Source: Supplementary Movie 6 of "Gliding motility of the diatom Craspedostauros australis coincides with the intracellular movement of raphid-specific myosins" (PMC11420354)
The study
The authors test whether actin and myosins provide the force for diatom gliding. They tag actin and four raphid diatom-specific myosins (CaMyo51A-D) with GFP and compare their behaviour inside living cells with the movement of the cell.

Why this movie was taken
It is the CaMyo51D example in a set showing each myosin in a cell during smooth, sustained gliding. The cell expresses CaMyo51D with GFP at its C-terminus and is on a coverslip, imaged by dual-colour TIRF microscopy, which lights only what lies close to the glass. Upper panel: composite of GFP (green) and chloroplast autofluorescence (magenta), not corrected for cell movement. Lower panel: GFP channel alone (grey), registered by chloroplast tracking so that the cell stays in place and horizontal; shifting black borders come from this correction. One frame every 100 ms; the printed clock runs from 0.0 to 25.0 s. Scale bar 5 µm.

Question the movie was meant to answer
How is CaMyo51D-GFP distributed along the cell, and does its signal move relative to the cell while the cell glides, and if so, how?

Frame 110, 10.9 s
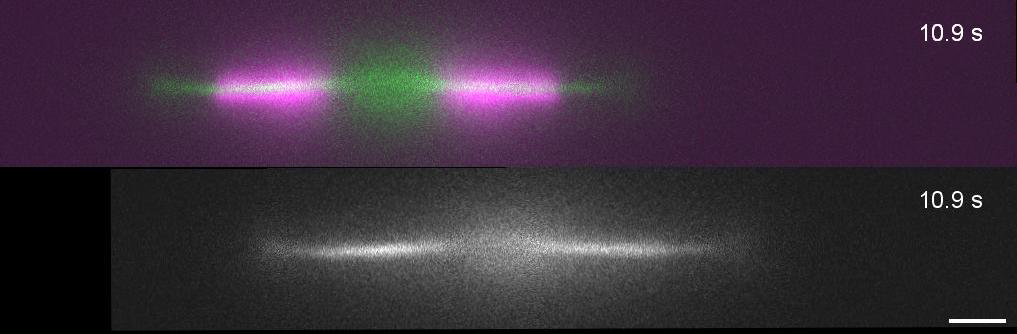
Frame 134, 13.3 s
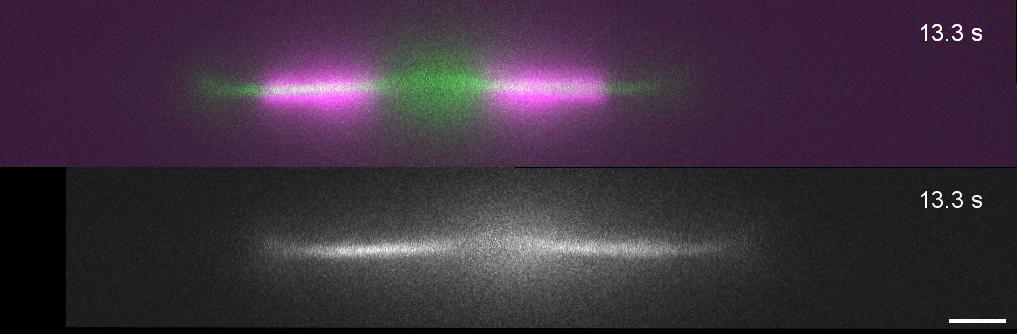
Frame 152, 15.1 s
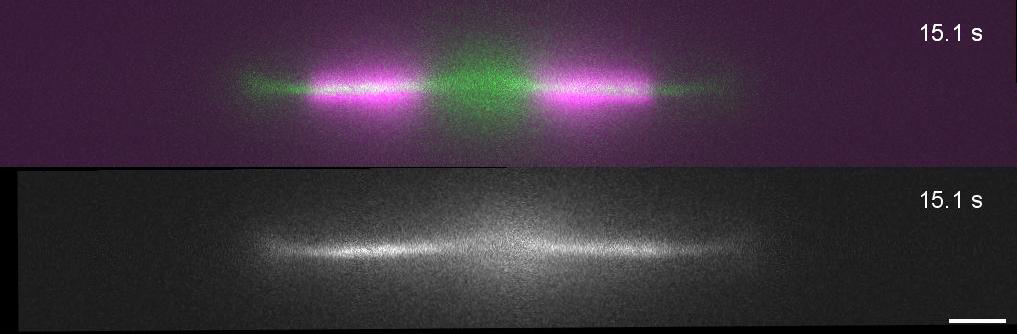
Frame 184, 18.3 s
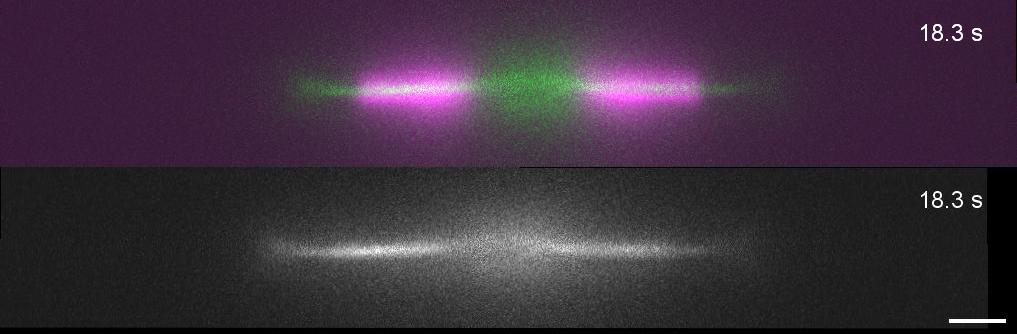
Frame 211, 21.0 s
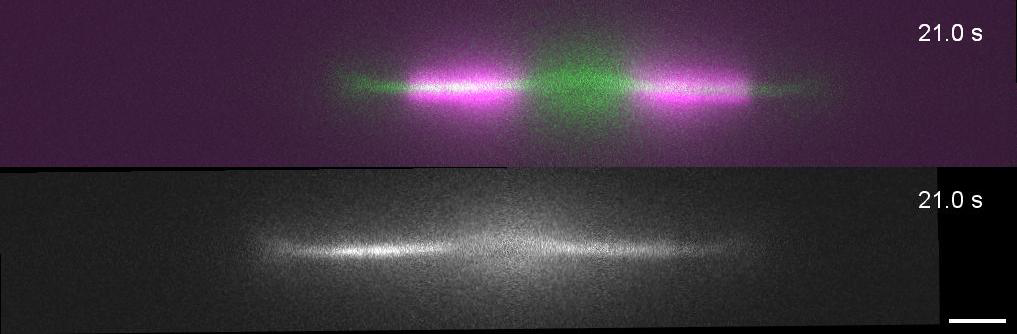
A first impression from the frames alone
The cell nearly stalls while CaMyo51D clusters keep running. The frames and notes show the cell falling to about 0.7 µm/s at 16.4-17.5 s, while clusters still move back at about 2.3 µm/s relative to the cell. Those clusters therefore move over the glass at roughly 1.5 µm/s. They lose little speed although gliding drops to less than half its mean, so the visible motor is neither fixed to the glass nor stopped by the load. Inference: either the link from motor through strand to glass has slipped, or these clusters carry cargo that is not attached to the glass and another motor population bears the load. The clutch idea is borrowed from other motile systems, and nothing here labels the strands.

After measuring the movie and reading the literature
Diatom motors keep running as gliding slows
In one gliding diatom, clusters of one myosin kept running backward at nearly their usual speed in all 5 measured slowdowns, which the source paper largely shows already and which does not by itself reveal a slipping clutch.

What cannot be tested comes first: the movie has no labelled strands, no traction and no second motor, so the proposed slipped clutch or unloaded cargo stays untested. Opposing force from the trailing half is also unreadable here.

What is seen: the cell slows to 0.67 µm/s at 16.4-17.5 s from a mean of 1.84, by two agreeing measures. It is a deep dip, not a stop. Clusters are real: 10 of 10 traces beat time-shuffled frames. In the dip they run rearward at a median of 2.6 µm/s, against 2.8 at 4-10 s and just after. Marks on the glass would move only at cell speed.

Comparing like positions, cluster speed is better kept than cell speed in 5 of 5 dips of this cell; at 16.9 s the cell falls to 0.38 of its surroundings and clusters stay at 1.07, though position bins scatter from 0.67 to 1.50.

Against full independence: a weak slope of 0.28 remains after correcting for position and time. One bright pair slows with the cell, and 13.5-18 s alone fits one-to-one coupling, although a later cluster slows near the same place after the cell has recovered. In Movie 14, a slow CaMyo51D cell, the pattern holds in 4 of 6 dips and fails in 2. In Movie 15 clusters creep at about 0.2 µm/s while the cell is almost still in the first minute, and speed up around the start of gliding, although one half runs some 30 s beforehand by eye. So the claim covers slowdowns during gliding, 9 of 11 dips in two cells, not rest. CaMyo51A shows no such flow; 51B and 51C could not be tested.

Most of this is in the paper: Fig. 3d plots this dip beside the kymograph, Fig. 4a shows no evident scaling, Fig. 6 shows CaMyo51D in slow and stationary cells, and the Discussion proposes compliance, slippery anchorage or elastic strands. Supplementary Fig. 5 shows speeds were taken from kymograph regions, so only the dip-by-dip comparison is added.

The weak coupling is likely (0.75) for these two gliding cells; its cause cannot be told.

One caution: Fig. 3d's scale gives speeds about 1.45 times the movie's bar, near the 130/86 nm pixel ratio in Methods. Inference: one uses the wrong pixel size. Ratios are unaffected.

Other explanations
1. Slipping or elastic link from motor to glass: compatible, but clusters outrun the cell in most stretches, so the dip needs no special slip event. Test needed: strand label or traction; not available. About 0.3 as main cause.
2. Clusters carry cargo or no load, another population pulls: compatible. Test needed: two myosins in one cell; not available. About 0.3.
3. Opposing force from the other raphe half, the paper's account of slow gliding: Movie 14 has converging halves, but the trailing half is unreadable in this dip. About 0.3.
4. Clusters slow in proportion to the cell: contradicted by 9 of 11 dips, favoured by one cluster pair, the 13.5-18 s fit and 2 dips. About 0.1.
5. Noise, camera pattern or marks on glass: marks would move at cell speed; shuffled frames do not give the ridges. Under 0.03.
6. Raphe curvature changing visibility or apparent speed along the cell: may add to inner slowing; slope survives position correction.
(1-3 are not exclusive.)

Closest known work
Nearest: PMC11420354 (source, opened): same cell, same excess of myosin over cell speed, lack of scaling in window averages, same slip/compliance idea. Left as new: only the dip-by-dip, position-matched count and the weak slope.
PMC13056149 (opened, passages): C. australis slows when raphe contact is poor; no myosin imaging of such dips.
PMC11962607 (opened, passages): gliding speed fluctuations in five diatoms; no labelled motors.
PMC3679542 (opened, passages): Chlamydomonas gliding starts when IFT trains pause on the glass; the load-bearing trains are the paused ones, unlike moving 51D clusters.
PMC12884444, PMC4014417, PMC12849310: search results only, not opened.

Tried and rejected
First crop missed the raphe. My first view that position explains most slowing was weakened: the slope stays 0.28 after position correction. Reading 13.5-18 s as 1:1 load coupling: not upheld over all dips. Trailing-half motion in the dip: no signal. Movies 4 and 5 set aside as unreliable. Trace ends are biased low by smoothing and not used. Trailing estimates before 3 s are dominated by the black border. Raw Movie 14 slope 0.11 is inside its null. Searches found no diatom report of this event beyond the source.

